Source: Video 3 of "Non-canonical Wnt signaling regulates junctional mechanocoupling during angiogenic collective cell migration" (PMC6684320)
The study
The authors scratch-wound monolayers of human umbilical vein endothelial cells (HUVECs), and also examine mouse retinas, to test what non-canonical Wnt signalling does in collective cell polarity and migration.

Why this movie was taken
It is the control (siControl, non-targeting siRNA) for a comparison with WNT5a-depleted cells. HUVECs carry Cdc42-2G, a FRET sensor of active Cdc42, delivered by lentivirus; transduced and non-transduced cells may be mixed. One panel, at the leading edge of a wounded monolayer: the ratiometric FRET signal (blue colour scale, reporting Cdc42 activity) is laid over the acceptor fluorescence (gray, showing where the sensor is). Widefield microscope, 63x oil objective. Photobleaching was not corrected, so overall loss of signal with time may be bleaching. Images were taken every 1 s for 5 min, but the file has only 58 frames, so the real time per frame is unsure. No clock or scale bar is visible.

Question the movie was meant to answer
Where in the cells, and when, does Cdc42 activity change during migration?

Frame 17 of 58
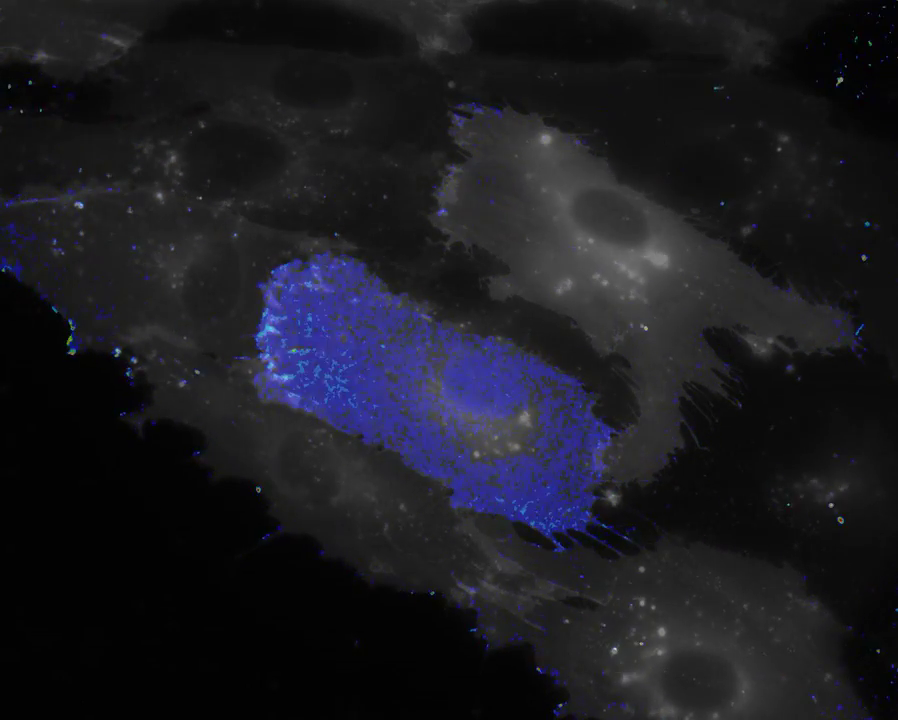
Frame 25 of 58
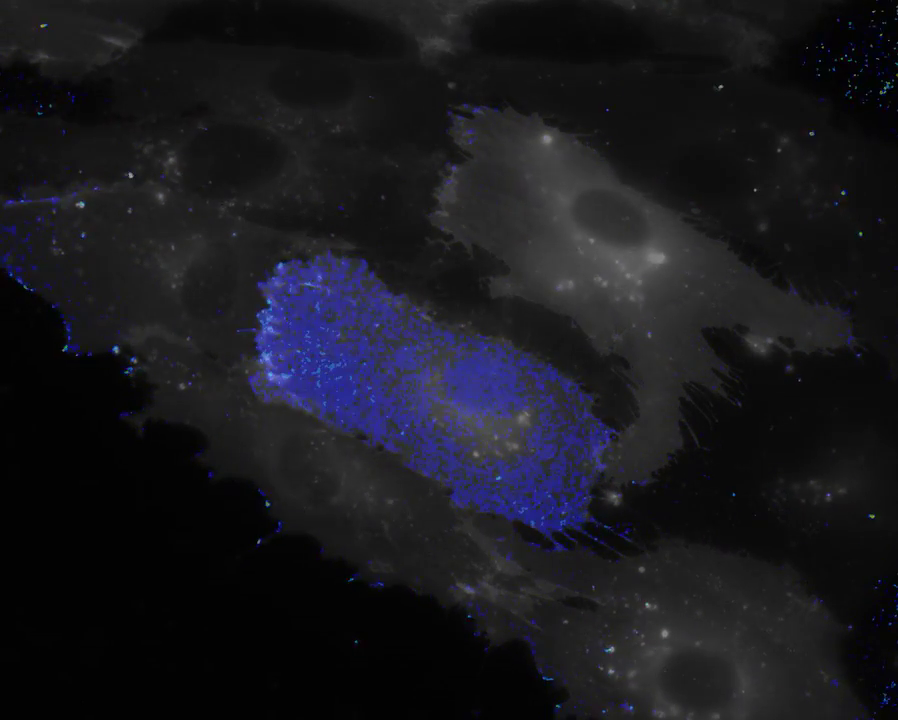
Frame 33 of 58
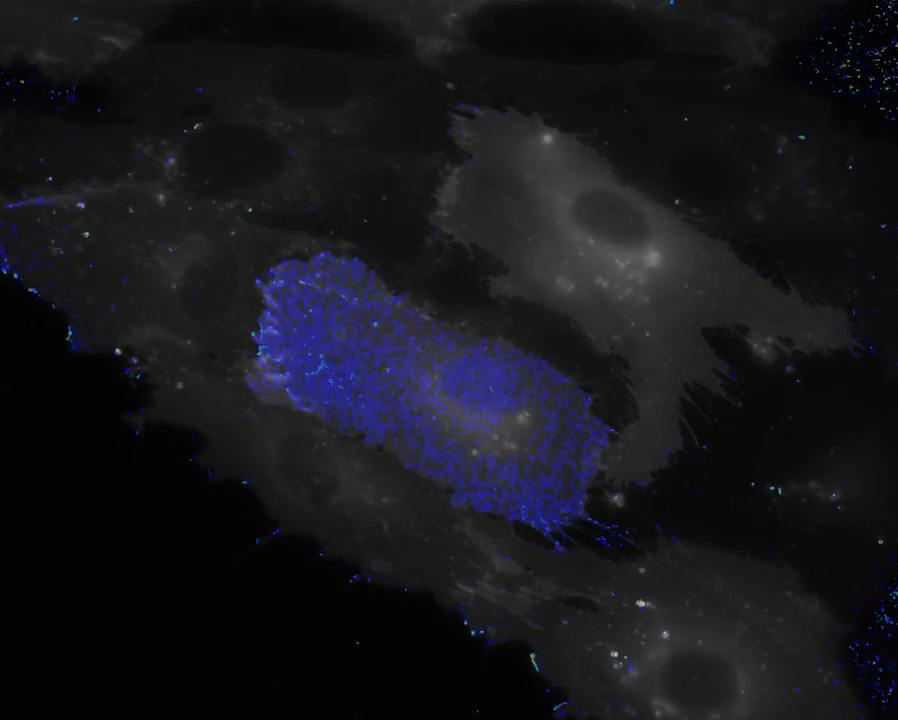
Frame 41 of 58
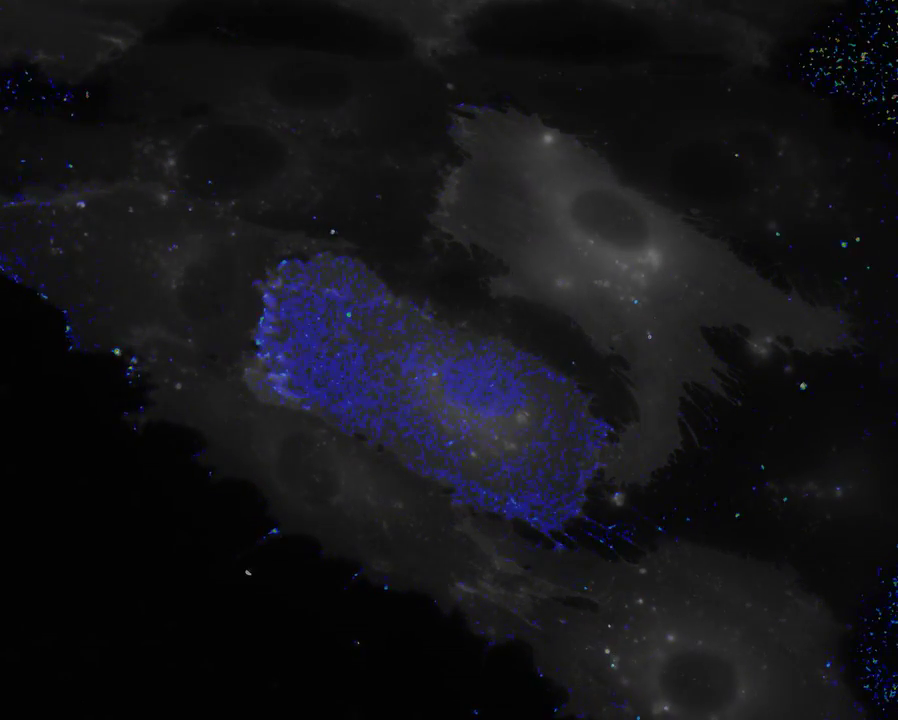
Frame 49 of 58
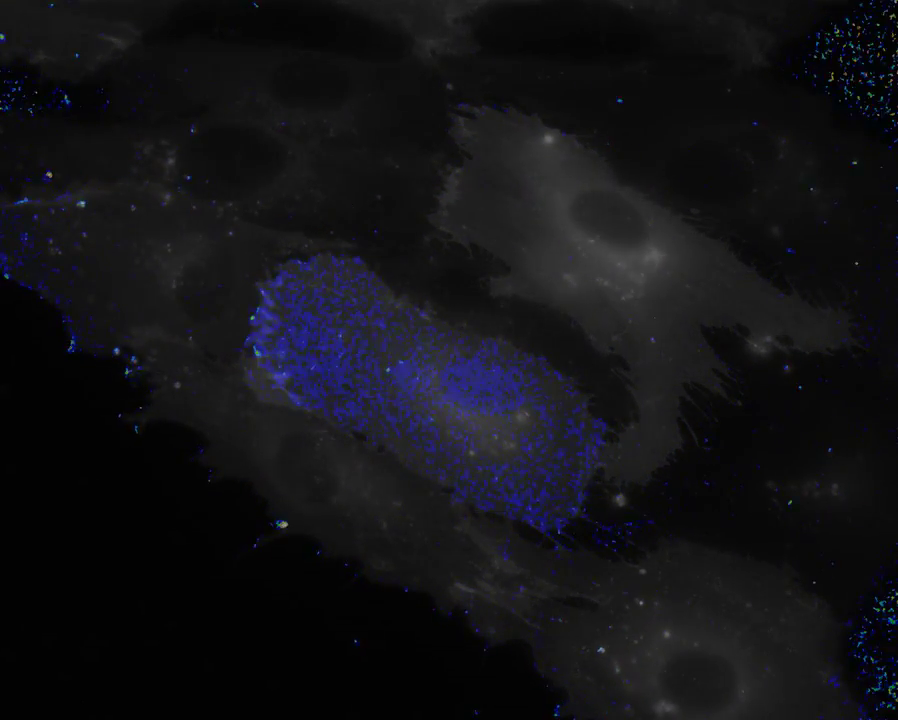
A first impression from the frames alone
A continuous marginal band resolves into a comb of long-lived, sensor-rich inward streaks. Seen: the marginal band of frame 1 becomes several separate streaks by about frame 17, roughly perpendicular to the margin and side by side. They stay in place for tens of frames while individual ratio pixels reshuffle. Known: leader endothelial cells can extend VE-cadherin fingers that followers wrap, and membrane curvature there can recruit regulators of actin. Inference: the streaks could be follower membrane wrapped around leader fingers, which would place Cdc42 signalling at a cell-cell guidance structure rather than at a free lamellipodium. Ruffles or adhesion-linked folds are alternatives, and sensor brightness adds to the overlay.

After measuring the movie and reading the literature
Stable membrane streaks at one follower's front
At the front of one migrating blood-vessel cell, where it touches the cell ahead, three bright inward-pointing streaks stay in place through the whole film; they look like known finger-like cell junctions, but the film cannot show which cell's membrane forms them or whether Cdc42 is really more active there.

Everything here rests on one margin of one follower cell. The tests that would settle its nature (VE-cadherin, actin and membrane labels, two-colour leader and follower, a non-binding sensor) cannot be run on these files. No independent movie repeats it: Videos 1 and 2 show the same cell, and Video 4 lacks a suitable front.

The follower meets the cell ahead along a blunt front. The first reader saw a band there break into a comb. The comb is real; the breaking-up mostly is not. In the sharper donor-channel Video 2, five peaks are separate in the first frame. Only the lower part is a continuous, display-saturated clump, which churns and dissolves by about frame 35, leaving one strong spike.

Three of the five peaks stay for 72 frames, wandering 0.1-0.2 micrometres (SD). One fades from the measured strip by frame 31 and one gives way to a neighbour. Two of the three survivors end only 4-7% above interior. Ratio pixels hardly repeat from frame to frame.

What are they? The paper's fixed cells have serrated VE-cadherin junctions of similar look, and electron microscopy by others shows leader tubes wrapped by follower membrane. One streak is brighter than an added leader layer would make it; the other two are not. I infer folded or wrapped follower membrane at a serrated junction (about 50%), wrapped cadherin fingers specifically about 35%. Overlap of the two cells, ruffles and adhesion-linked folds remain open. The streaks' immobility does not choose between them, because the leader landmarks barely move either.

Is Cdc42 more active there? Higher-ratio pixels are enriched in streaks over gaps at matched distance from the edge in all 24 of frames 1-24 (excess 0.27, 0.26, 0.16; largest shifted nulls 0.15, 0.13, 0.05), then little, and not at all in frames 45-58. Bright perinuclear areas lack such pixels. Against this, streak-free cytoplasm has more of them in frames 1-10 and as many in 11-16. Blue coverage is no higher in streaks than gaps in frames 17-34, and mean blue excess is lower in streaks in sampled frames 1-26. Bleaching is uncorrected and colour is not a ratio. Streak-specific activation is suggested, not shown.

The authors cropped this interface as Video 2 and show its serrations in Figure 9L. They report Cdc42 activation at boundaries; I found no mention of streaks or their lifetime. This is a likely new case of a known junction type.

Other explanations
(1) Leader-follower overlap, two sensor layers or JAIL-like: ~25%. For: 2 of 3 persistent streaks are within one leader layer. Against: the y 150 streak exceeds it. 
(2) Ruffles or back-folded lamellipodium: ~12% for the stable comb; ~65% for the lower clump, which churns and dissolves. Against for the comb: position SD 0.1-0.2 um. 
(3) Folds above matrix adhesions or stress-fibre ends: ~13%. For: immobility, inward orientation. Neither supported nor excluded; no adhesion marker. 
(4) Display artefact: ~85% for the upper 'band becomes comb' transition (brightness, saturation, bleaching). Not for the streaks themselves, which are in the donor channel too. 
(5) Ratio enrichment through signal-to-noise or overlay blending: ~50%. For: bleaching uncorrected; cyan excess not matched by blue coverage; colours cannot be turned back into ratio. Against: no cyan in bright perinuclear areas; excess above shifted-mask nulls.

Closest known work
Nearest opened: PMC13404086 (passages; J Cell Biol 2026). Same: leader tubes engulfed by follower membrane with folds at leader-follower junctions; BAR proteins including CIP4 and the RhoGAP ARHGAP17 recruited in HUVECs. Differs: VE-cadherin imaging and EM; no Cdc42 sensor in passages read. Left as new: only a Cdc42-sensor view of one such-looking margin over 72 frames, with suggested transient enrichment. 
PMC6159904 (Hayer 2016, engulfed cadherin fingers): could not be opened, so an unread gap in the novelty check. 
PMC8110786 (passages) and PMC4947187 (passages): asymmetric/focal adherens junctions recruit PACSIN2 on one side; no Cdc42 activity imaging found in passages read. 
PMC5738342 (passages): junction-associated lamellipodia overlap the neighbour; supports rival 1. 
Search abstracts only: PMC4010534 (another Cdc42 sensor, protrusions), PMC8418531 (ratio artefacts at thin edges), PMC8220754 (Cdc42 at keratinocyte junctions).

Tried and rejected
Two earlier streak/gap comparisons had few or uneven gap pixels (n~50-170 against ~3,000; n=34 at frame 1) and were replaced by local-contrast and distance-matched masks; their adverse results are reported above. Segmented lengths merged neighbours (L up to 12.9 um) and are not used. Drift and repeats checked: main drift <=0.6 px, no repeated frames in the main movie, about one in five repeated in Video 2. Follower nucleus registration (shifts to 6.5 px) judged unreliable; it is not used. My earlier argument that the edge advances past the streaks was withdrawn, since the advancing segment holds no tracked streak. Real time per frame not established.

